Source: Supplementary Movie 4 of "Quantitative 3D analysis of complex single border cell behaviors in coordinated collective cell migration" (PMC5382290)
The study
The authors film border cell clusters migrating between nurse cells in live, isolated Drosophila egg chambers, and build software (CCMToolKit) to segment, track and measure every cell and nucleus in 3D. A cluster is a central pair of polar cells surrounded by border cells.

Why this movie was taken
It is one of a pair of example movies comparing types of coordinated cluster movement. It is a computer reconstruction, not raw fluorescence, of a wild-type cluster imaged by confocal microscopy (PH-GFP on cell membranes, histone-RFP in nuclei). Colours give cell identity; in the paper's reconstructions nuclei are shown inside the cell surfaces. The yellow line is the polar axis, through the centres of the two polar cells. The grey plane is probably the plane perpendicular to it (not stated for this movie). The small box at top right seems to be another view of the same scene. Time points 1 to 40 are printed; the study sampled every 1-1.5 min, but the interval here is not given. No scale bar.

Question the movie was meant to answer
How do the cells and the polar axis move, relative to each other and to the imaged volume, as the cluster migrates?

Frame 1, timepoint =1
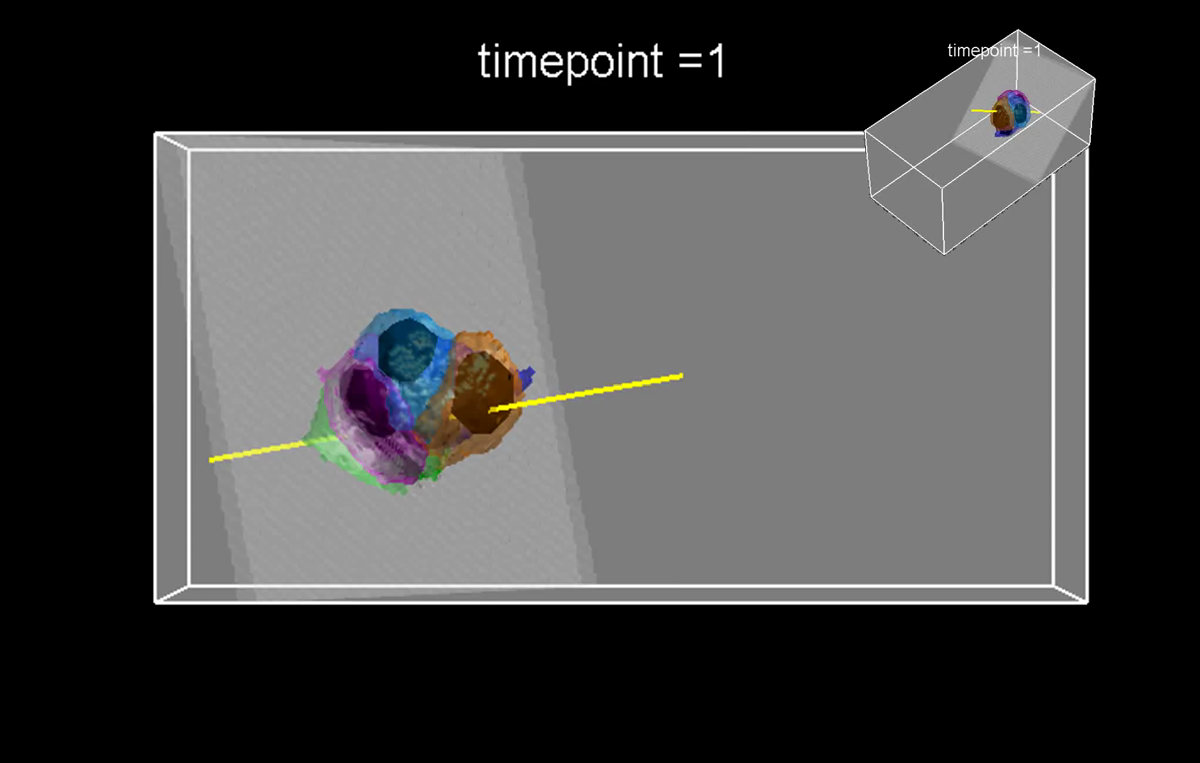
The border cell cluster is a small travelling tissue. Two non-motile polar cells at its centre are carried by the motile border cells wrapped around them. In the egg chamber, polar cells secrete Unpaired, which activates JAK/STAT signalling and is needed to specify border cells and make them migrate (PMC4938652). The border cells then squeeze between nurse cells toward the oocyte, guided through the receptors PVR and EGFR, which shape Rac activity (PMC9556596). Rac-driven protrusions pull the front forward, and E-cadherin provides both grip on the nurse cells and cohesion within the group. The nurse cells are not reconstructed here, so the apparently empty surroundings are really crowded tissue.

The study shows this cluster as its example of a rotating mode, beside a cluster in running mode. The polar axis lets the experiment separate travel of the whole group from turning of its core and from border cells changing places around that core.

At timepoint 1 the cluster is compact and cohesive, its border cells fitted closely together with large nuclei filling much of each visible cell body. The polar axis looks lengthwise in this view, but the small second view shows that it is also tilted by roughly 40 degrees in depth, its front end nearer to us. The cluster sits near one end of the volume, probably with its route through the larger space ahead. A short projection from a mostly hidden cell protrudes on that side, possibly an exploratory protrusion, but a single frame cannot show motion or identify a leader.

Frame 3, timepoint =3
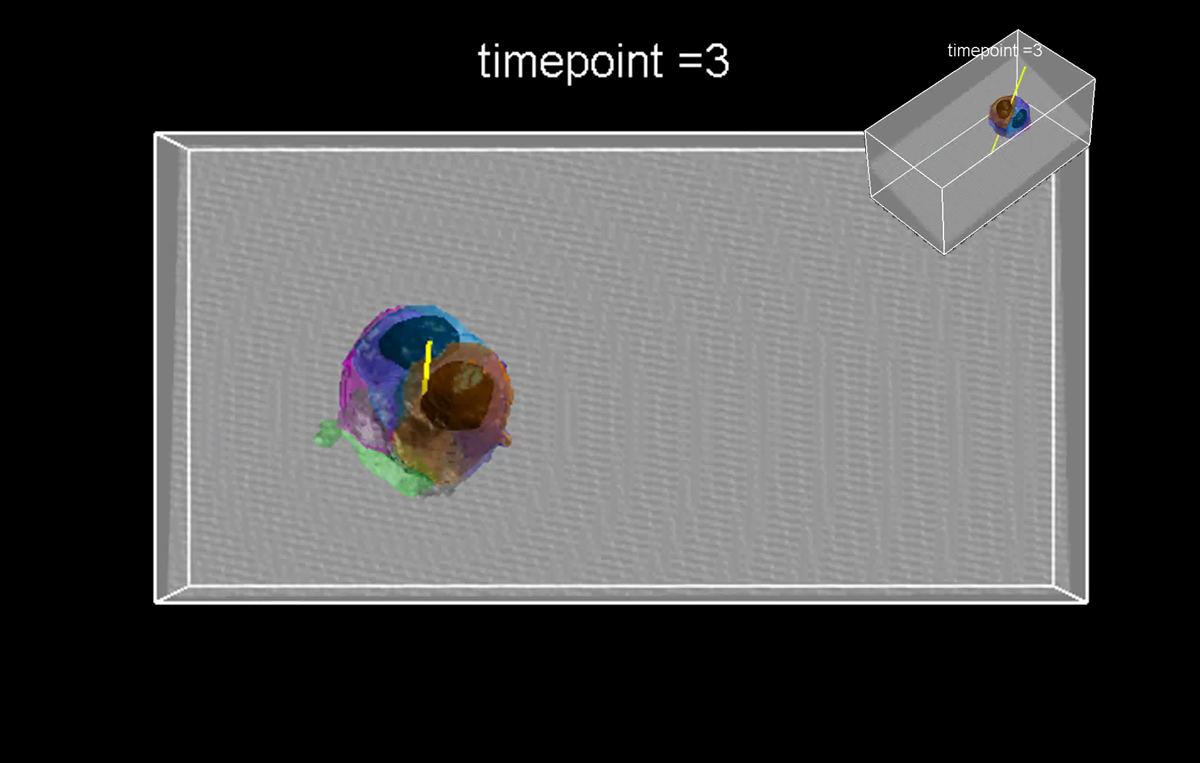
The cluster is turning almost on the spot, with no clear forward travel yet. The polar axis swings modestly by timepoint 2, then more sharply by timepoint 3, when it lies near the line of sight. Because it was already tilted in depth, the whole real turn is about 50 degrees. The border cells turn the same way: the front cell rolls toward the viewer, while the rear cell that faced us slides around the side. They keep their neighbours and the outline becomes rounder, so this looks like rolling of a cohesive group, not cells swapping places.

The axis appears to turn further than the border cells do, its near end leaving the front cell and approaching the upper one, so the polar pair may also be pivoting inside its jacket. Because the two centres are probably close together, a small displacement or segmentation error could exaggerate that angle. Unequal traction on the surrounding nurse cells could supply the torque.

The short forward projection has retracted or rotated out of view, so it did not pull the group ahead. At the rear, one border cell's edge narrows into a knobbed extension, probably a lingering attachment or a side protrusion.

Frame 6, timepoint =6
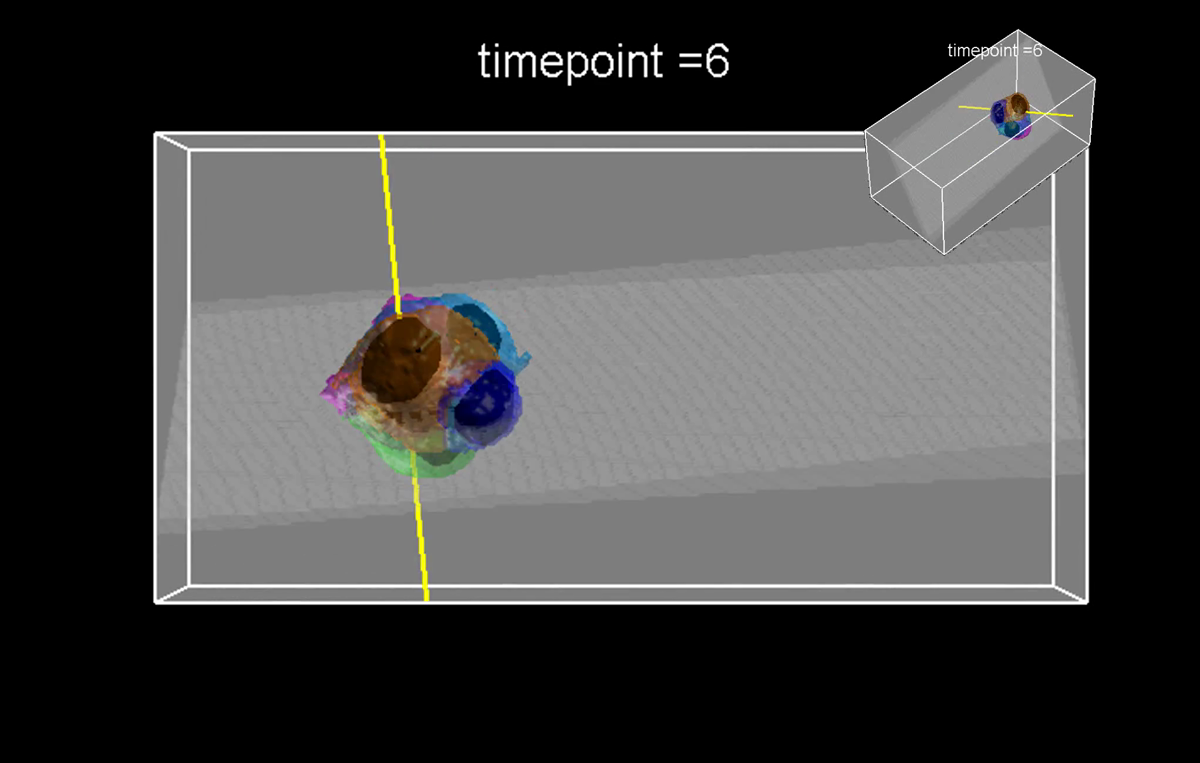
The cluster is still turning rather than travelling, and its core and jacket roll in the same sense. The polar axis goes from near the line of sight to largely crosswise by timepoint 4 as its near end rises. The two views together make this a real turn of only about 35 degrees, much less than it looks in projection, and about 15 degrees more follow by timepoint 6. The border cells roll steadily through both steps: the cell facing us climbs, the upper cell sinks toward the far side, and a previously hidden cell rolls into view. The near end of the axis still emerges beside the same upper cell, so the polar pair is turning largely with its jacket, probably held by E-cadherin contacts.

By timepoint 6 the large border cell facing us has also slid rearward and the upper cell has moved toward the presumed front. The lowest cell stays nearly in place, so this is not rigid rolling: cells probably also slide along one another while staying joined.

The rear knob is assigned to a different cell by timepoint 5, then shrinks to a tip of a third. It may be one shared attachment relabelled, or successive brief protrusions; none yields net travel.

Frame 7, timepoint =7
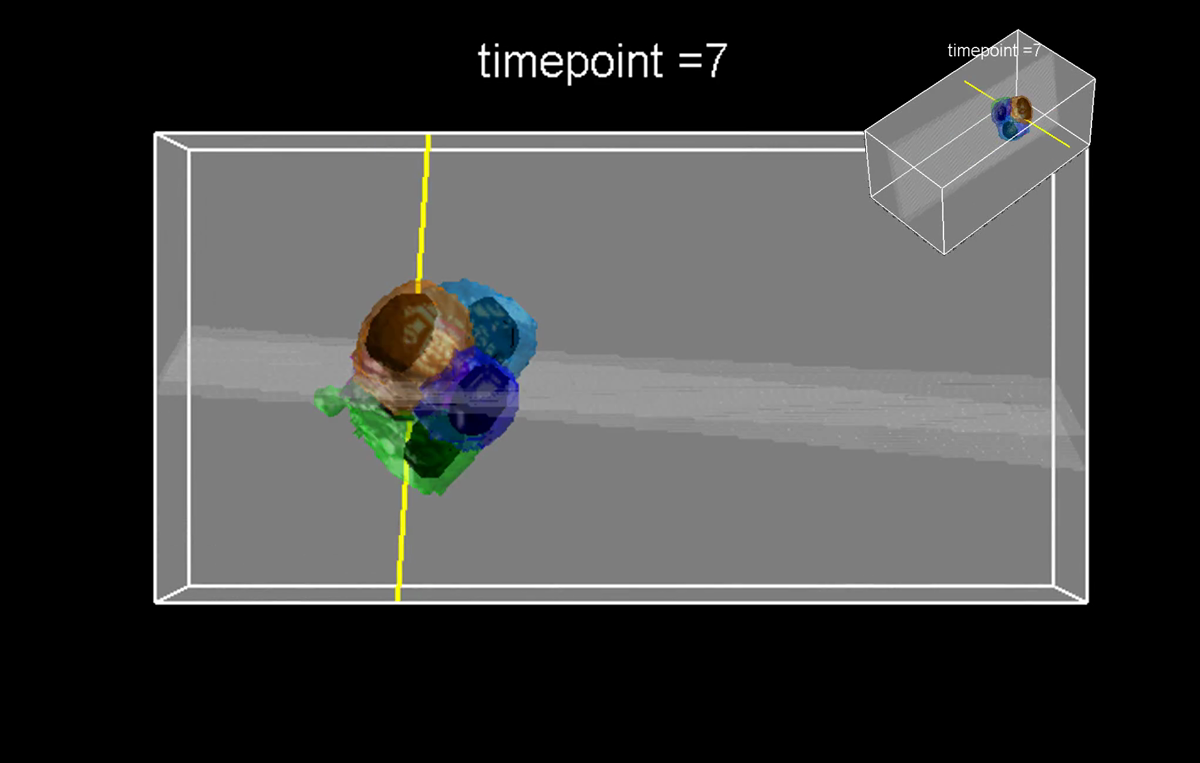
The cluster is rolling about its long route rather than advancing, and this time core and jacket appear to turn the same way. The plane, broad at timepoint 6, is now almost edge-on, so the polar axis has lost most of its remaining depth tilt and lies nearly crosswise. Meanwhile the border cell facing us moves upward and the lowest cell comes into fuller view beneath it. Coupled rolling, probably through E-cadherin contacts, fits this step better than independent pivoting of the polar pair.

The turn is not purely rigid. The dark-nucleus neighbour on the front side barely moves, while the facing cell rounds up and uncovers parts of its neighbours, as if it drew in a spread margin; actomyosin contraction is a plausible cause.

The small spike on the upper front cell has gone. At the rear, a knob now belongs to the lowest cell, a further change of owner that still leaves shared attachment and relabelling open. Neither brought clear forward progress.

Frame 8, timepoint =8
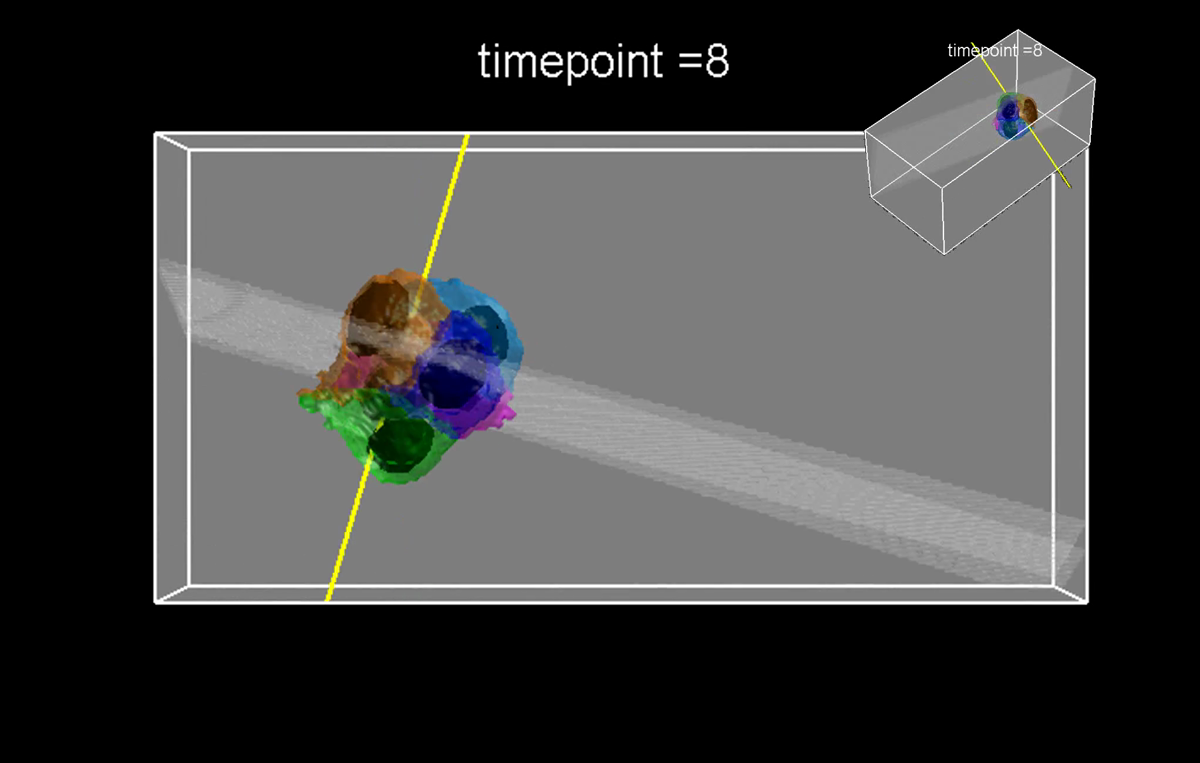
The cluster slips slightly back toward its rear while rolling, so traction is still producing turning rather than advance. The nearer border cells move rearward more than the deeper upper front cell, while a hidden cell comes out at the lower front with a ragged edge. This suggests a twist about a roughly crosswise axis on top of the roll about the route, probably as unequal grip on the nurse cells pulls one face back. The ragged edge may be an early protrusion, but exposure by rolling explains it equally well.

The polar axis tilts by a little over ten degrees in this view, its upper end toward the front. Its real turn is about 20 degrees, because its upper end also keeps rolling away from us. The jacket continues that roll, the facing and lowest nuclei both rising, so this step gives no good evidence that the polar pair pivots on its own.

At the rear, the upper border cell tapers into a tail beside the lowest cell's knob. Two cells now converge on one persistent site, which favours a shared attachment over unrelated brief protrusions. A lingering adhesion there could resist advance, though its tension cannot be seen.

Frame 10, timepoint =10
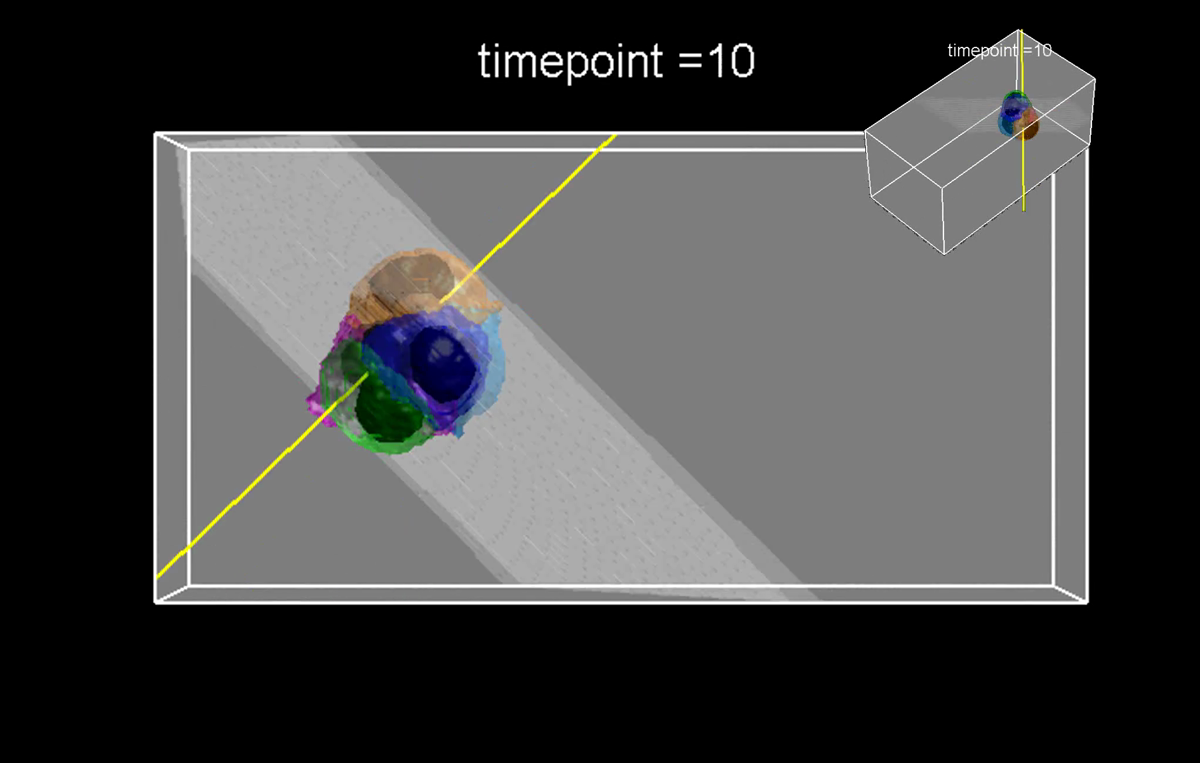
The cluster keeps spinning in place, and core and jacket turn largely together. The polar axis swings about 30 degrees further in this view, its upper end toward the front, in two similar steps; the broader plane by timepoint 10 shows added depth tilt, making the real turn about 35 degrees. The border cells turn the same way: the upper cell moves frontward, the front cell slips down behind the facing cell and the lowest shifts rearward. This agreement is what adhesion between the polar pair and its jacket, probably through E-cadherin, would produce.

The two rear extensions disappear in sequence, the upper cell's tail shrinking first and the lowest cell's wedge by timepoint 10, leaving a rounder group. This looks like release of a rear grip, though rotation may hide part of it, and a mostly hidden cell now shows a knob nearby. The ragged front edge also fades without leading an advance. Losing these rear extensions brings no forward travel, so a rear attachment was probably not the only restraint.

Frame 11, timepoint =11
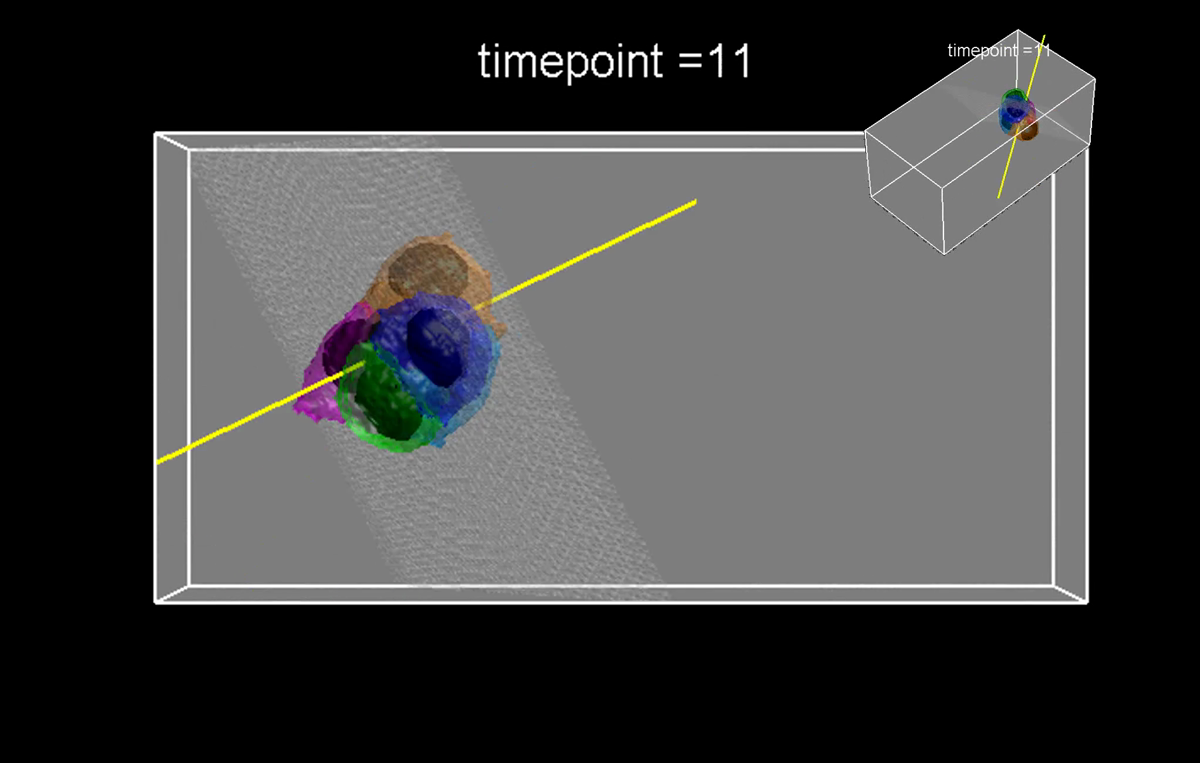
The cluster rolls on about its long route, with the polar pair turning along with its border cells. The polar axis swings almost 20 degrees further toward the long route, its upper end frontward and also deeper. The upper cell moves up and behind, and the facing nucleus rises by nearly a tenth of the group's width, which on a cluster this small is a roll of comparable size. The lowest nucleus shifts little, so the jacket still deforms while it rolls. There is thus little need for the core to pivot on its own here.

The clearest individual movement is at the rear, where the mostly hidden cell slides out from beneath the group. Its nucleus comes into view, its margin on the lower front disappears, and its small knob becomes a broad wedge. This cell is probably sliding or spreading along nurse cell surfaces. Its wedge also weakens the idea that the rear grip had been released: another cell may have taken it over. The front edge has not advanced, so the group stretches rearward without travelling forward.

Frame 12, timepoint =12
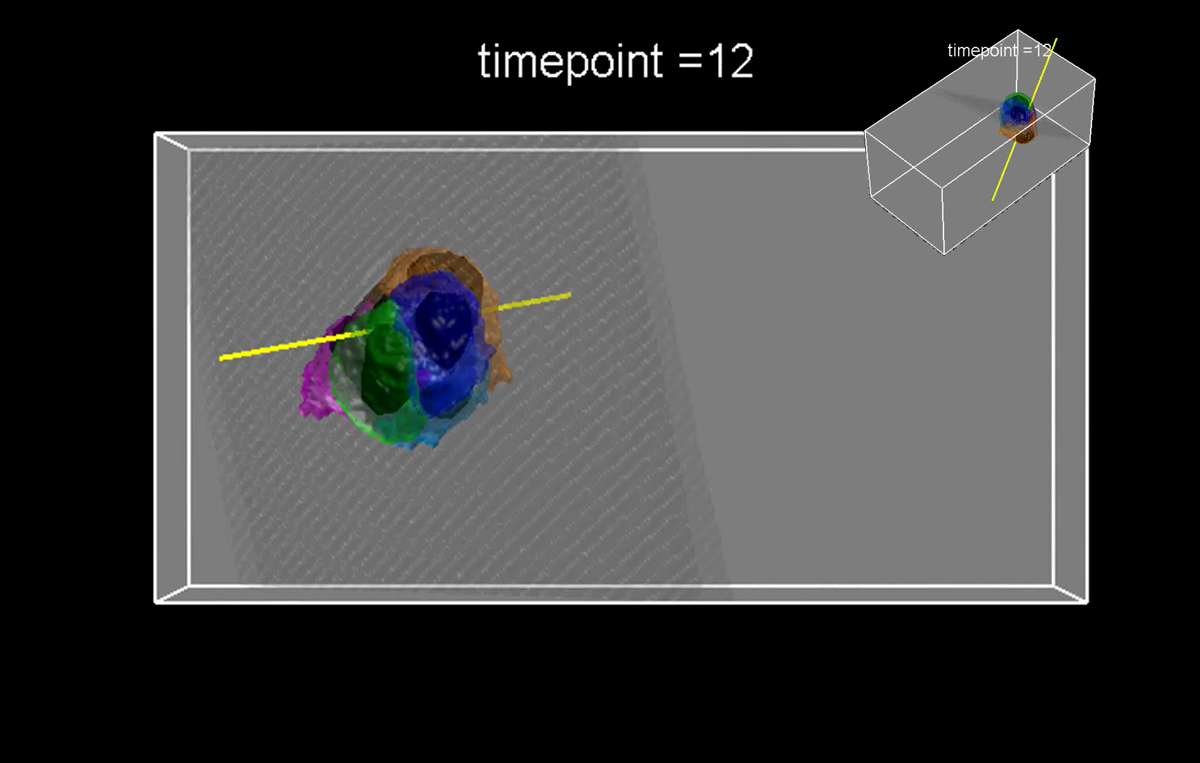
The cluster makes a strong roll about its long route, and border cells and polar pair again turn together. The facing and lowest cells rise while the upper cell sinks back behind the facing cell, which now covers much of its nucleus. The polar axis turns the way such a roll would carry it: it flattens by about 15 degrees and foreshortens as its front end tips deeper, spreading the plane broadly, a real turn of about 20 degrees. The facing and lowest nuclei, and the boundary between those cells, also swing upright. Matching motion of core and jacket over successive steps favours a close mechanical coupling over free pivoting.

The rear cell's wedge stays put while its neighbours roll over its nucleus, probably because it still grips nurse cell surfaces. At the front, the upper cell's margin draws down into a small hook, perhaps a protrusion or just an edge exposed by rolling. The group still makes no clear forward progress.

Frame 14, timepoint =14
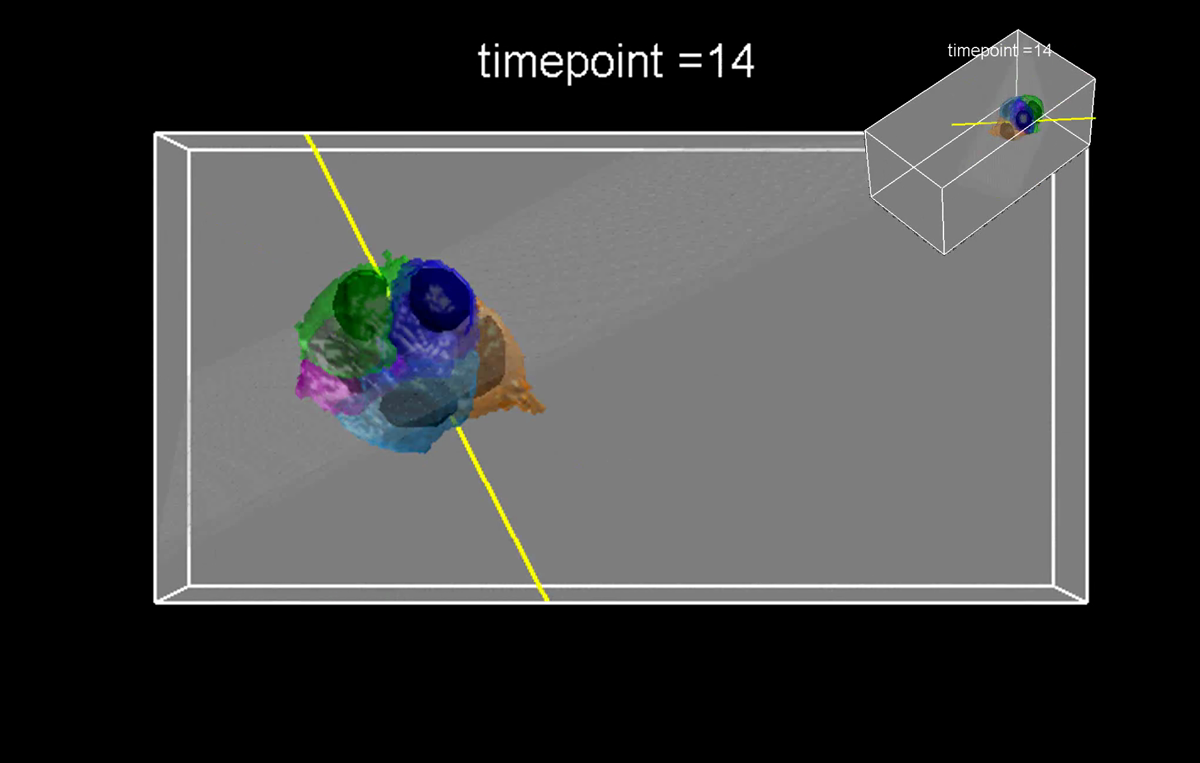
The cluster continues its roll about the long route, carrying core and jacket together. The facing and lowest cells climb to the top, the upper cell drops behind them to the front side, and a cell from underneath rolls into view with its nucleus. The polar axis turns in the matching sense: its nearer, rearward end rises and its deeper, frontward end sinks. It swings about 45 degrees in this view by timepoint 13 and 30 more by timepoint 14, ending closer to crosswise. Two consistent steps strengthen the case for coupling, probably through E-cadherin, though projection prevents comparing the two angles exactly.

The upper cell's hook lengthens into a pointed extension toward the presumed front, mostly by timepoint 13. Its growth beyond the group favours a real protrusion, probably Rac-driven, over mere exposure. The cell bodies have not followed, so it has not yet produced advance. The rear cell's wedge is largely covered, then exposed again in nearly the same place, consistent with a lasting rear grip.

